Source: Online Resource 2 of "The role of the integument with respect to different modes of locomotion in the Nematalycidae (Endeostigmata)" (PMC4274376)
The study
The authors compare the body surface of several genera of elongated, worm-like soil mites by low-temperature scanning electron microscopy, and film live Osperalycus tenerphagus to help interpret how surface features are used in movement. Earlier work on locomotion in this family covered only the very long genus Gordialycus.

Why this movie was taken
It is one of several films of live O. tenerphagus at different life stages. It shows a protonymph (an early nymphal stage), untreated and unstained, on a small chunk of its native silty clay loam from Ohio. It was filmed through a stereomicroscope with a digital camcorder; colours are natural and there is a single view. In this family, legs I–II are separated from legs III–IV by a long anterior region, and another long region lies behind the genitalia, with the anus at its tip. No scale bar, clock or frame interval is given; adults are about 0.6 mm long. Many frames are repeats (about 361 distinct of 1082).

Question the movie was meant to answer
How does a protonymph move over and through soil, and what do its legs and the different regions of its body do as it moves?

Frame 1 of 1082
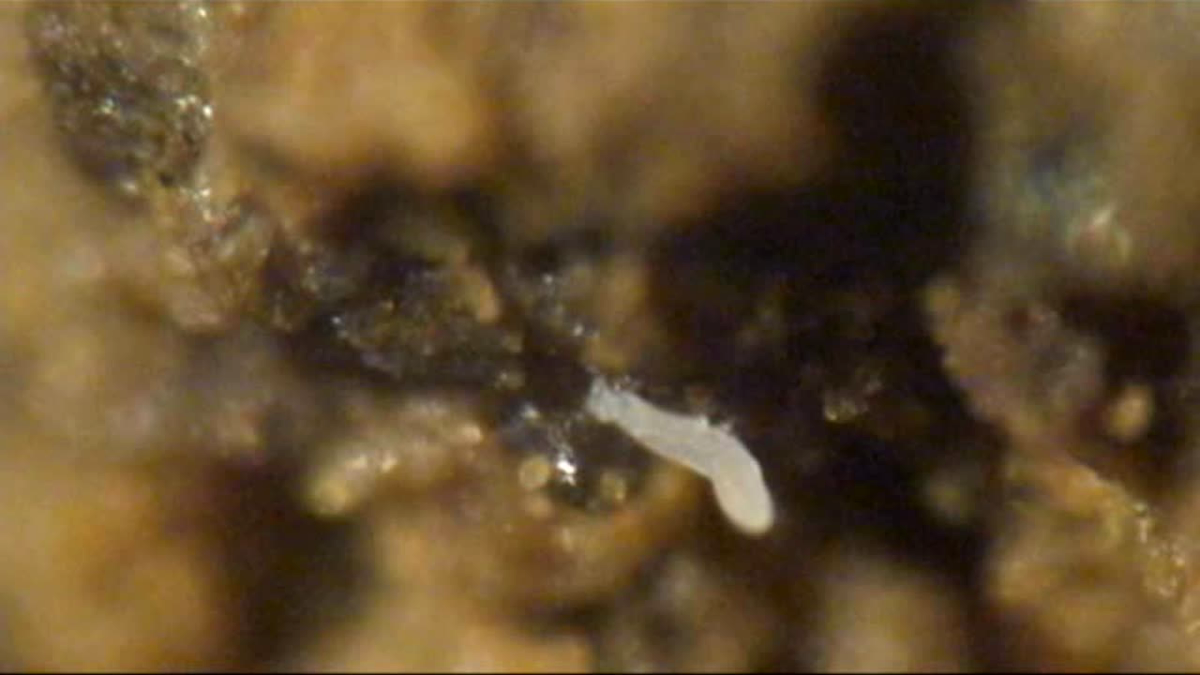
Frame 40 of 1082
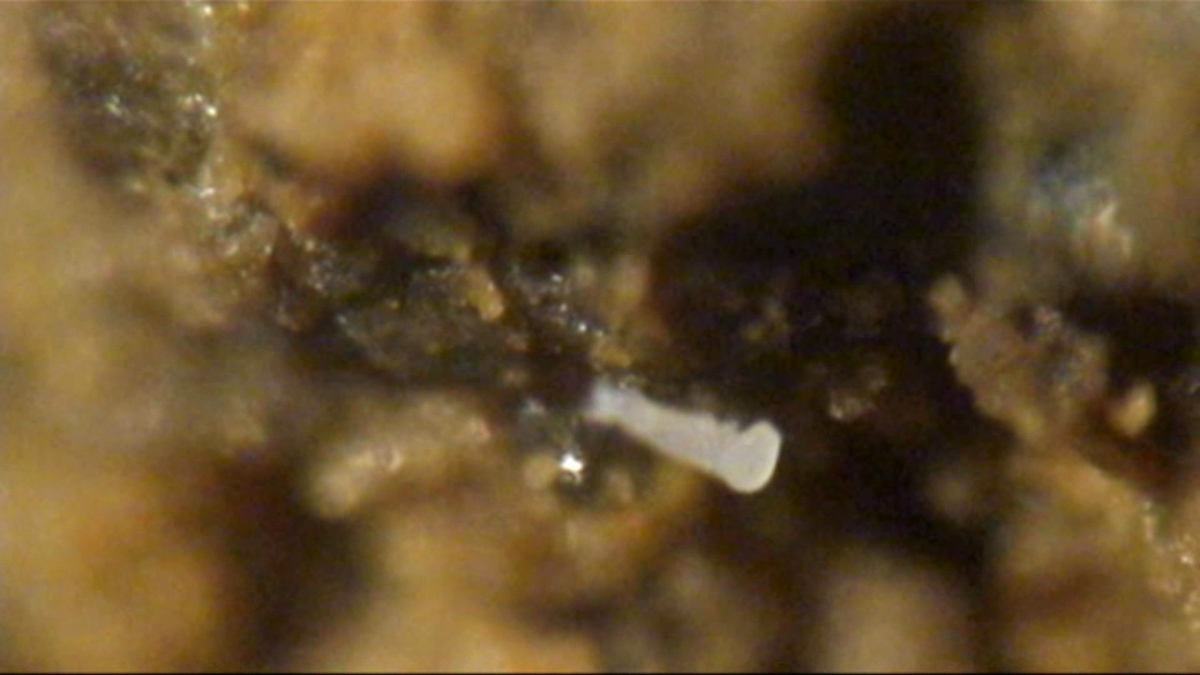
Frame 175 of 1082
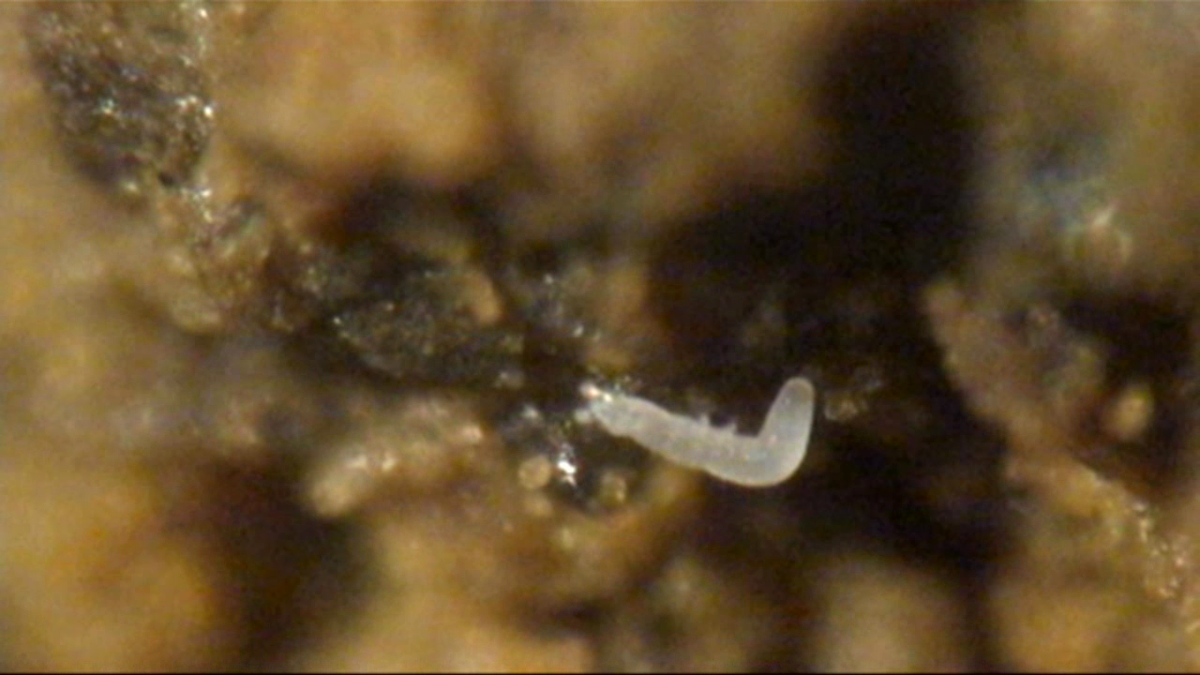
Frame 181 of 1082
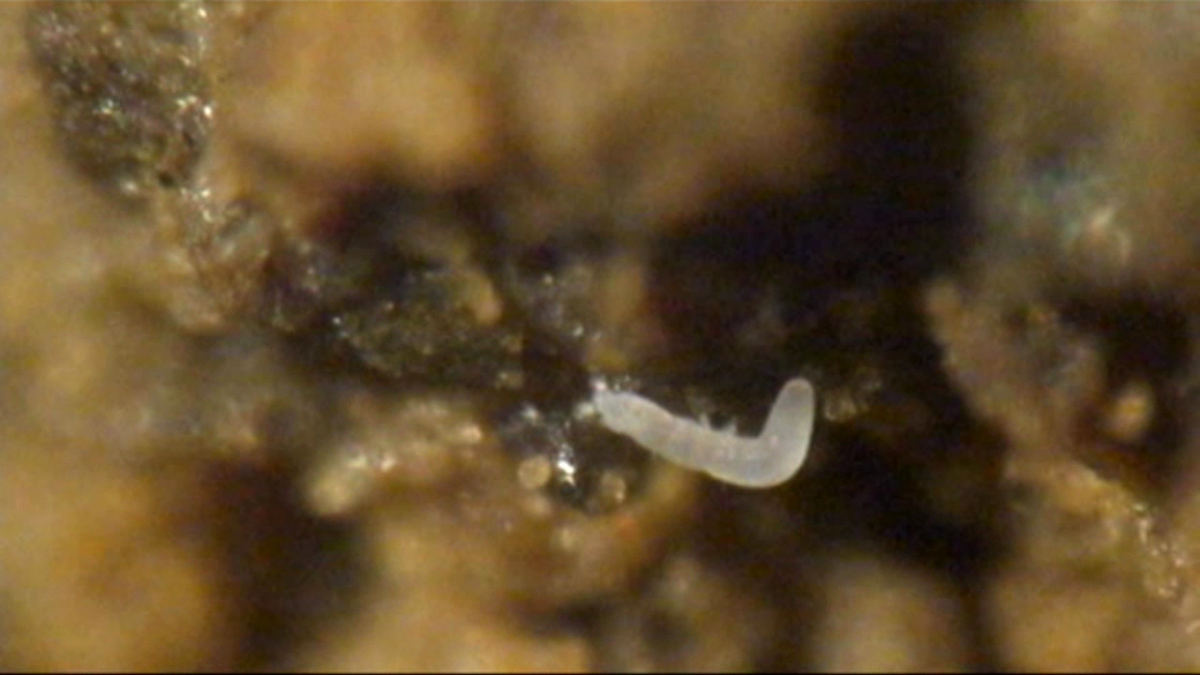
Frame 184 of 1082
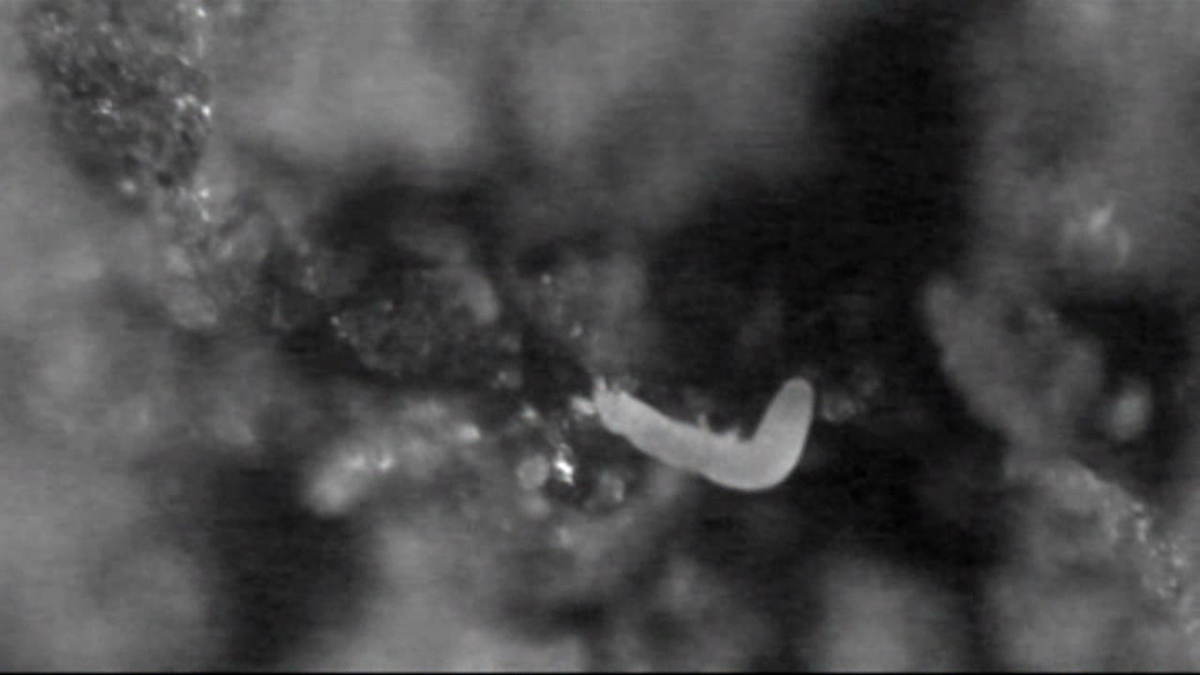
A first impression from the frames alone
The tail searches, settles, and only then does the front let go. The frames show the post-genital region sweeping while the front stays at the soil edge. It points away from the leg side at 1, looks foreshortened at 31-62, is straight at 93 and curls toward the legs at 124-175. The foreshortening suggests a three-dimensional sweep. The tip then stops beside a grain, and by 217-247 the front spreads its legs and leaves the edge. This order would fit an inchworm-like rule in which one end is placed before the other is released. It is only one transition and contact is not visible, so the causal link is inference.

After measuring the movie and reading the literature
Young soil mite plants tail before moving front
In one sequence from one film, a young worm-like soil mite swings its tail about while its front trunk stays put, the tail tip then stops and holds still, and only after a pause does the front trunk swing to a new spot, which fits the tail anchoring that the film's makers already described but does not show that one step causes the next.

The causal rule proposed (place the tail, then release the front) could not be tested properly, and the one check the companion films allow goes against a strict form of it. What is confirmed is a single sequence: 1 of 1 tail sweeps, one protonymph, one film.

The protonymph begins with its front at a soil edge and its post-genital region pointing away from the leg side. Over about 130 file frames the tail tip moves widely: down, foreshortened, out straight, then curling up to the leg side. It comes to rest at about 133-141, a little left of a small grain. It then varies by only about 1 px relative to the grain for the next 40 frames, against sweeps of about 100 px before. The front trunk, corrected for drift, nearly keeps its place through the sweep and for about 50 more file frames. It shifts about 10-15 px between 191 and 195, and the front has swung about 50 px by 241. Motion energy shows the same order.

Against 'only then': a front leg already moves at 109-121, before the tail has stopped, and the foremost trunk creeps about 10 px. The footage turns greyscale at 185, so time may be missing. Later the tip shifts about 8 px and, near the end, about 20 px.

That the tip is anchored is likely but inferred. It nearly keeps its place while the region behind it bends and straightens and while the front folds back under the body. Contact is out of view.

In Online Resource 1 (older instar), the tip is planted for long spells and steps forward in about four bouts with the front nearly in place, but front and tail activity are nearly uncorrelated. In Online Resource 3, a protonymph reaches into a void while its tail slides. The full order was found in 0 of 3 other movies.

The paper covers the main point. It captions this film as anchorage, describes bending, contracting, pushing in the tip and extending, suggests that long setae locate an anchorage point, and draws tail anchored, then front extended, in Fig. 7a. What is left is the wide sweep, the pause and the sideways swing, from one bout. Outside mites, Tribolium larvae plant terminal pygopods as leg swings begin, measured over 117 plants; leech crawling uses the same two-anchor logic. This is a timed example of a described behaviour with an untested causal idea attached.

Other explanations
1. Chance order of two independent movements (about 0.35 for the order itself; compatible with anchoring). For: n=1; near-zero correlation of front and tail activity in Online Resource 1; a front leg moves during the sweep. Against: the front trunk at x=650 and x=690 stays within a few px throughout the sweep and moves only after a still period of the tail.
2. The sweep is not searching but bending and contraction before pushing off (about 0.4). For: the paper describes that step. Against: the tip visits at least two other places first and extends at 93-113 before curling. Intent cannot be read from the film.
3. Tail free in the void and merely still (about 0.1). Against: the tip holds place while the body behind it bends and straightens. Not excluded, since contact is unseen.
4. Artefact of focus, drift or splice (about 0.05 for the order). Drift is about 5-8 px before 320 and was subtracted; a cut at 185 could hide time but not reverse the order.

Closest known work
Nearest: PMC4274376 (source, opened in passages and its Discussion): same film; anchoring of the tail before front extension is stated and drawn. Left as new: only the wide sweep, the measured pause and the sideways front swing on a planted tail, each from one bout.
PMC12045640 (Tribolium larvae, opened at passages): terminal pygopods are planted, and planting coincides with leg-swing initiation (117 plants, 13 larvae), read as a stabilising anchor; cutting thorax-abdomen connectives impairs it. Same idea, quantified. Differs: insect larva; planting coincident with leg swing rather than well before a whole front swing.
PMC6071192 (leech crawling, opened at passages): alternating elongation and contraction with front and rear sucker attachment. Differs: different animal and organs.
PMC12015574 (caterpillar crawling, title and abstract only): grip and elasticity.
No other paper on Osperalycus movement came up in the searches.

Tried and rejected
First tip tracker was cropped at y=400 and clipped the tail; replaced. Between about frames 430 and 700 the trackers jump between body parts, so the tip's place there was judged by eye. Grain template fails briefly near 129 and in the greyscale part. Automatic tail bouts in Online Resource 1 are affected by soil-wide brightness or refocus changes and partly disagree with tip tracking; used only to say that no strict gate is seen. The front track in Online Resource 3 is unreliable because the head is in shade, and the tail top was clipped by the crop before about frame 100; judged by eye.

